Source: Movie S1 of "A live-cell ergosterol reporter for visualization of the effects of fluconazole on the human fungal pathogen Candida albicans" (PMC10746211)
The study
The authors adapt a genetically encoded sterol sensor, D4H (domain 4 of the perfringolysin O bacterial toxin) fused to a red fluorescent protein, to follow ergosterol in living Candida albicans during growth and when ergosterol synthesis is disturbed.

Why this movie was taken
It is part of the basic description of the reporter in budding cells, apparently wild-type and without drug (a separate movie covers fluconazole). RFP-D4H is made in the cytoplasm, so it can only bind ergosterol accessible from there, such as in the inner leaflet of the plasma membrane. Washed, overnight-grown cells were placed on agarose pads; budding growth was in synthetic complete medium at 30°C. Spinning-disk confocal, one panel, shown in inverted grey: darker means more reporter signal. The matching figure uses maximum projections of 26 sections 0.4 µm apart; the movie is probably the same. The clock appears to be hours:minutes, 00:00 to 03:00, 19 frames, so about 10 min apart. No scale bar is visible in the frames seen.

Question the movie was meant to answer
Where is the ergosterol reporter signal in these cells, and does its distribution change over time?

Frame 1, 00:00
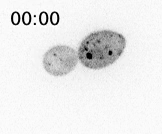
Ergosterol is the main sterol of *Candida albicans*: the yeast makes it in the endoplasmic reticulum and moves it, by vesicles and lipid-transfer proteins, mostly to the plasma membrane, where it orders the bilayer. RFP-D4H, made in the cytosol, binds sterol only where enough is exposed on a cytosol-facing leaflet, so it reports accessible ergosterol rather than total sterol (the threshold is about 20 mol%, PMC7265315); unbound sensor remains diffuse. In other work on budding yeasts, a new bud is built by secretion directed along polarized actin, and the movie asks where accessible ergosterol sits as such growth resumes.

At the start, two yeast-form cells, fresh from overnight culture and probably still largely quiescent, touch end to end, perhaps a mother and daughter; neither shows an obvious bud. The larger cell carries more reporter, spread throughout its body and concentrated in two intense internal-looking spots and several smaller ones. The smaller cell has little more than half that diffuse signal and only a few faint puncta, so the two probably differ in sensor level, accessible sterol or both. Neither has a continuous dark rim that would mark strong plasma-membrane enrichment. The bright spots could be sterol-rich endosomal or vacuole-associated membranes, or sensor aggregates; if this is a projection, their depth is uncertain, and membrane above and below the cell adds to the diffuse signal.

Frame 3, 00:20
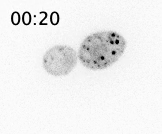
The larger cell is reorganizing its reporter-bearing compartments before any bud appears. Its two dominant RFP-D4H spots have given way to about five intense ones, three of them clustered toward the pole away from its neighbour, with smaller puncta scattered elsewhere. The spots rearrange at each time point, so they are mobile bodies in the cytoplasm rather than fixed membrane patches. That fits endosomes or vacuole-associated membranes moving, fusing or dividing, although drifting sensor aggregates remain possible, and 10 min sampling is too coarse to follow individual spots.

The diffuse signal falls by the same proportion, about a quarter, in both cells. Because the smaller cell fades as fast without gaining bright spots, a cause common to both, such as photobleaching or sensor turnover, explains this better than sensor moving onto the larger cell's internal membranes. Pale rounded areas in the larger cell may be vacuoles that exclude the sensor. Neither cell has gained a plasma-membrane rim, and the polar cluster alone does not show that a bud site has been chosen.

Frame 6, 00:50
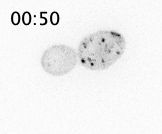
The larger cell has placed accessible ergosterol on one stretch of its cortex, perhaps marking where it will bud. A short RFP-D4H band now lies flat along the cell edge near the pole away from its neighbour, where only separate puncta lay 10 min earlier. Its shape suggests sensor bound to the plasma membrane's inner leaflet. In other work on budding yeasts, Cdc42 directs actin cables and secretory vesicles to the future bud site, and sterol-rich membrane delivered there could produce such a patch. However, there is no outgrowth yet, and flattened or aligned endosomes just beneath the membrane could look the same in this single time point.

Elsewhere in this cell, the spots keep changing position and number, and the large round ones have mostly given way to smaller bodies. The smaller cell has nearly lost its faint puncta and shows no local patch, but a weak, even rim now outlines it: its edge is about 1.5 times its interior, against near equality at 00:20. The edge itself has dimmed, so the rim is probably plasma-membrane sensor unmasked as unbound sensor falls faster. Diffuse signal in both cells is down to just over 40% of its starting level, again pointing to a shared loss.

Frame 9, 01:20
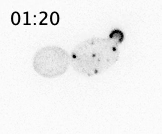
The larger cell has budded, and it concentrates accessible ergosterol in the membrane of the new bud. The cortical band at 00:50 thickened into a dense cap by 01:00, was a small rimmed sphere by 01:10, and is now a larger bud with an intense crescent around its tip and sides, fading toward the neck. This strongly supports the earlier reading of the band as a nascent bud site rather than endosomes that happened to line up.

The crescent follows the bud surface, as expected for RFP-D4H on the inner leaflet, while the mother's cortex still lacks a strong rim. D4H is often enriched in buds of *S. cerevisiae* too (PMC12705765). Probably, polarized secretion brings in sterol-rich membrane faster than it spreads, with endocytic recycling and a neck diffusion barrier helping to retain it; local lipid composition could also make sterol more accessible there.

The mother now has fewer puncta, with one intense body persisting at the pole beside her neighbour and another near the neck. Her diffuse signal has nearly halved since 00:50, while the neighbour's has dropped only about a fifth. The two fell in step before the bud emerged, so the mother's extra loss fits sensor moving into the bud. The smaller cell remains faint, evenly rimmed and unbudded.

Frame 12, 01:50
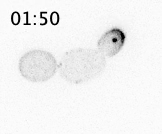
The growing bud is taking over most of the reporter in this mother-bud pair. The mother still had bright RFP-D4H bodies at 01:30, one near the neck, but kept only one strong spot, at the pole opposite the bud, by 01:40, and now has only faint puncta. Meanwhile, the bud gained internal spots, one already at 01:30 and a second near the neck at 01:40, and it now holds a single larger one. This suggests that sterol-bearing endosomes enter the bud, perhaps carried along actin by myosin V, and then fuse, although 10 min sampling shows neither passage nor fusion, and bodies in the mother may simply have dispersed. Since 01:30 the mother has lost nearly half her signal and the bud has gained about a third, while their sum changes little. The bud now carries roughly two-thirds of the pair's signal. The neighbour stays constant, so bleaching alone is an unlikely cause of the mother's loss.

The bud has grown into an ovoid, yet its cap remains strongest around the tip while membrane nearer the neck is paler. Secretion and local recycling probably still focus there, so the older bud membrane holds less accessible ergosterol; a neck barrier alone would not produce this gradient. The smaller cell, still unbudded, has been enlarging slightly.

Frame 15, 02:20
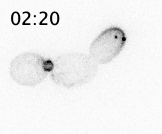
The smaller cell has now started its own bud, repeating the larger cell's sequence about 70 min later. It had first widened by about a tenth, whereas the larger cell budded without clear enlargement, so it may have needed to grow to a size threshold. RFP-D4H formed a faint cortical patch beside its neighbour at 02:00, a dense cap at 02:10 and a small rimmed sphere at 02:20. As the cap formed, both the interior signal and the weak even rim of the cell body dropped by a quarter or more, so sensor already in the cell probably moved to newly accessible ergosterol there, though new sensor may contribute. This cell had no bright internal spots beforehand, so a visible store of such bodies is not needed to build the patch. Its bud emerges at the pole touching the neighbour, whereas the larger cell budded from the opposite pole; if the two are mother and daughter, this cell is using a site next to the old division site. Either pole fits the bipolar budding reported for *C. albicans* (PMC4881018).

The older bud keeps elongating, but its tip crescent thins and weakens. Membrane expansion, less focused secretion or sensor loss could explain this. An intense spot now persists against its apical membrane, possibly a docked endosome, with a smaller spot inside.

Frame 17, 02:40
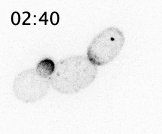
The older bud appears to have switched from tip growth to division: accessible ergosterol has left its tip and collected at the neck. Its apical RFP-D4H crescent is nearly gone by 02:30, when faint signal marks the neck, and by 02:40 a patchy cortical band covers the bud's base while the bud barely enlarges. In other work on *C. albicans*, the exocyst, which tethers secretory vesicles, moves from the tips of small buds to the neck at cytokinesis (PMC4881018), which fits this reversal. The band lies mostly on the bud side, so sensor supply or sterol accessibility may differ across the neck; no septum is visible, so separation is unproven. The two apical spots become one internal spot, perhaps by fusion.

The mother's diffuse signal rises by about half by 02:30 as the bud's falls, and by 02:40 the two are nearly equal. Sensor freed from the bud membrane may have spread back through a neck still open to the cytosol, though new sensor in the mother would look similar. She also shows a few weak puncta, with no clear new bud site. The smaller cell's bud widens by about half and concentrates reporter at its distal side, repeating the older bud's gradient. Its expansion probably pushes the touching cells into their new angle.

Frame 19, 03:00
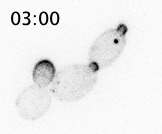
Both products of the first budding have re-entered the cycle almost together, each concentrating accessible ergosterol at its own new bud. By 02:50 the RFP-D4H band at the daughter's base had largely dispersed, while a dense cap formed at her far pole and a patch appeared on the mother's side of the old neck. By 03:00 both are small rimmed buds. The bud at the old neck is darkest on its side facing the daughter, as expected if the mother made it. Two independent polarity sites support the earlier reading of completed division, though the cells stay attached. The mother rebuds beside the division site and the daughter opposite it, both consistent with bipolar budding (PMC4881018).

Patch to bud takes about 10 min here, against about 20 in the two earlier buddings. However, the earlier dense caps also became buds within 10 min, so with this sampling the difference may only reflect when the thin first patch was caught. The daughter's intense spot stays in her body below the new bud, and the mother had only weak puncta, so cortical enrichment need not consume a visible internal store. The smaller cell's bud keeps enlarging with its tip-weighted gradient. Accessible ergosterol thus follows sites of active growth, moving between them each cycle.

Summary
*Candida* makes ergosterol in the ER and sends most of it to the plasma membrane. RFP-D4H reports only the part exposed to the cytosol. At 00:00 two unbudded cells held diffuse sensor, with intense internal bodies mainly in the larger one. Diffuse signal then fell in step in both cells, to just over 40% by 00:50, probably by bleaching or turnover. The larger cell's bodies rearranged until 00:50, when a cortical band formed, which became a bud by 01:10. Reporter then covered the growing bud, strongest at its tip, while the mother lost nearly all her bright bodies by 01:50. The smaller cell showed a weak, even plasma-membrane rim from about 00:40, widened by about a tenth, then ran the same sequence: a patch at 02:00 and a rimmed bud at 02:20. In the older bud, reporter left the tip and gathered near the neck (02:30–02:40), then dispersed as mother and daughter each marked a new site (02:50) and budded (03:00). Polarized secretion and recycling probably keep sterol concentrated or accessible where the surface is expanding, and redirect it as the cycle proceeds. The movie shows sensor position, not the vesicles or actin.

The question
The movie answers clearly where the reporter goes. Signal begins diffuse and in internal bodies (00:00), then concentrates at a presumptive bud site (00:50), over the bud with a tip-weighted gradient (01:50, 02:20), at the neck (02:40), and at new buds (03:00). Mother-cell membrane stays weak. All four bud emergences seen were preceded by a cortical patch or cap. The untreated cells of the study's fluconazole movie also show bud-site caps and neck bands, and the drug-treated cells there lose bright caps from later buds, which supports a need for ergosterol. *S. cerevisiae* often enriches D4H in buds and necks (PMC12705765), but fission yeast shows even or slightly reduced D4H at growing poles (PMC7265315), so growth does not attract the probe in every yeast. The movie answers only partly what this says about ergosterol: sensor supply, bleaching and sterol accessibility cannot be separated from sterol amount. Summed signal in the image rises by about two-thirds after 01:50, so new sensor probably outpaces bleaching late on, although concentrating sensor at the cortex can also raise a maximum projection. The internal bodies are unidentified; in fission yeast, similar D4H bodies carry the endosomal marker Syb1 (PMC7265315).

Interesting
First, the mother lost her bright bodies as bodies appeared in her bud (01:30–01:50). She lost nearly half her signal and the bud gained about a third, while her neighbour stayed constant. I am moderately confident of net redistribution, less so of transport of endosomes or aggregates. Photoconvertible sensor, faster imaging and myosin V or actin disruption would test it.

Second, one intense body stayed in the daughter while she built a new cap (02:40–03:00). It may be a stable compartment or an aggregate, rather than a sterol store drawn on for budding; I am unsure which. FM4-64 and endosomal markers, FRAP and a non-binding D4H mutant would distinguish them.

Third, mother and daughter rebudded almost together, at proximal and distal sites; an untreated pair in the fluconazole movie also rebudded nearly together, both at distal poles. In *S. cerevisiae*, daughters usually delay, through small size and a daughter-specific programme (PMC2756959). This large daughter may already have passed the size threshold, whereas the smaller starting cell grew before budding. Confidence is low from so few pairs. Many pairs, with size measurements and Cdc42 and septin reporters, would test it.

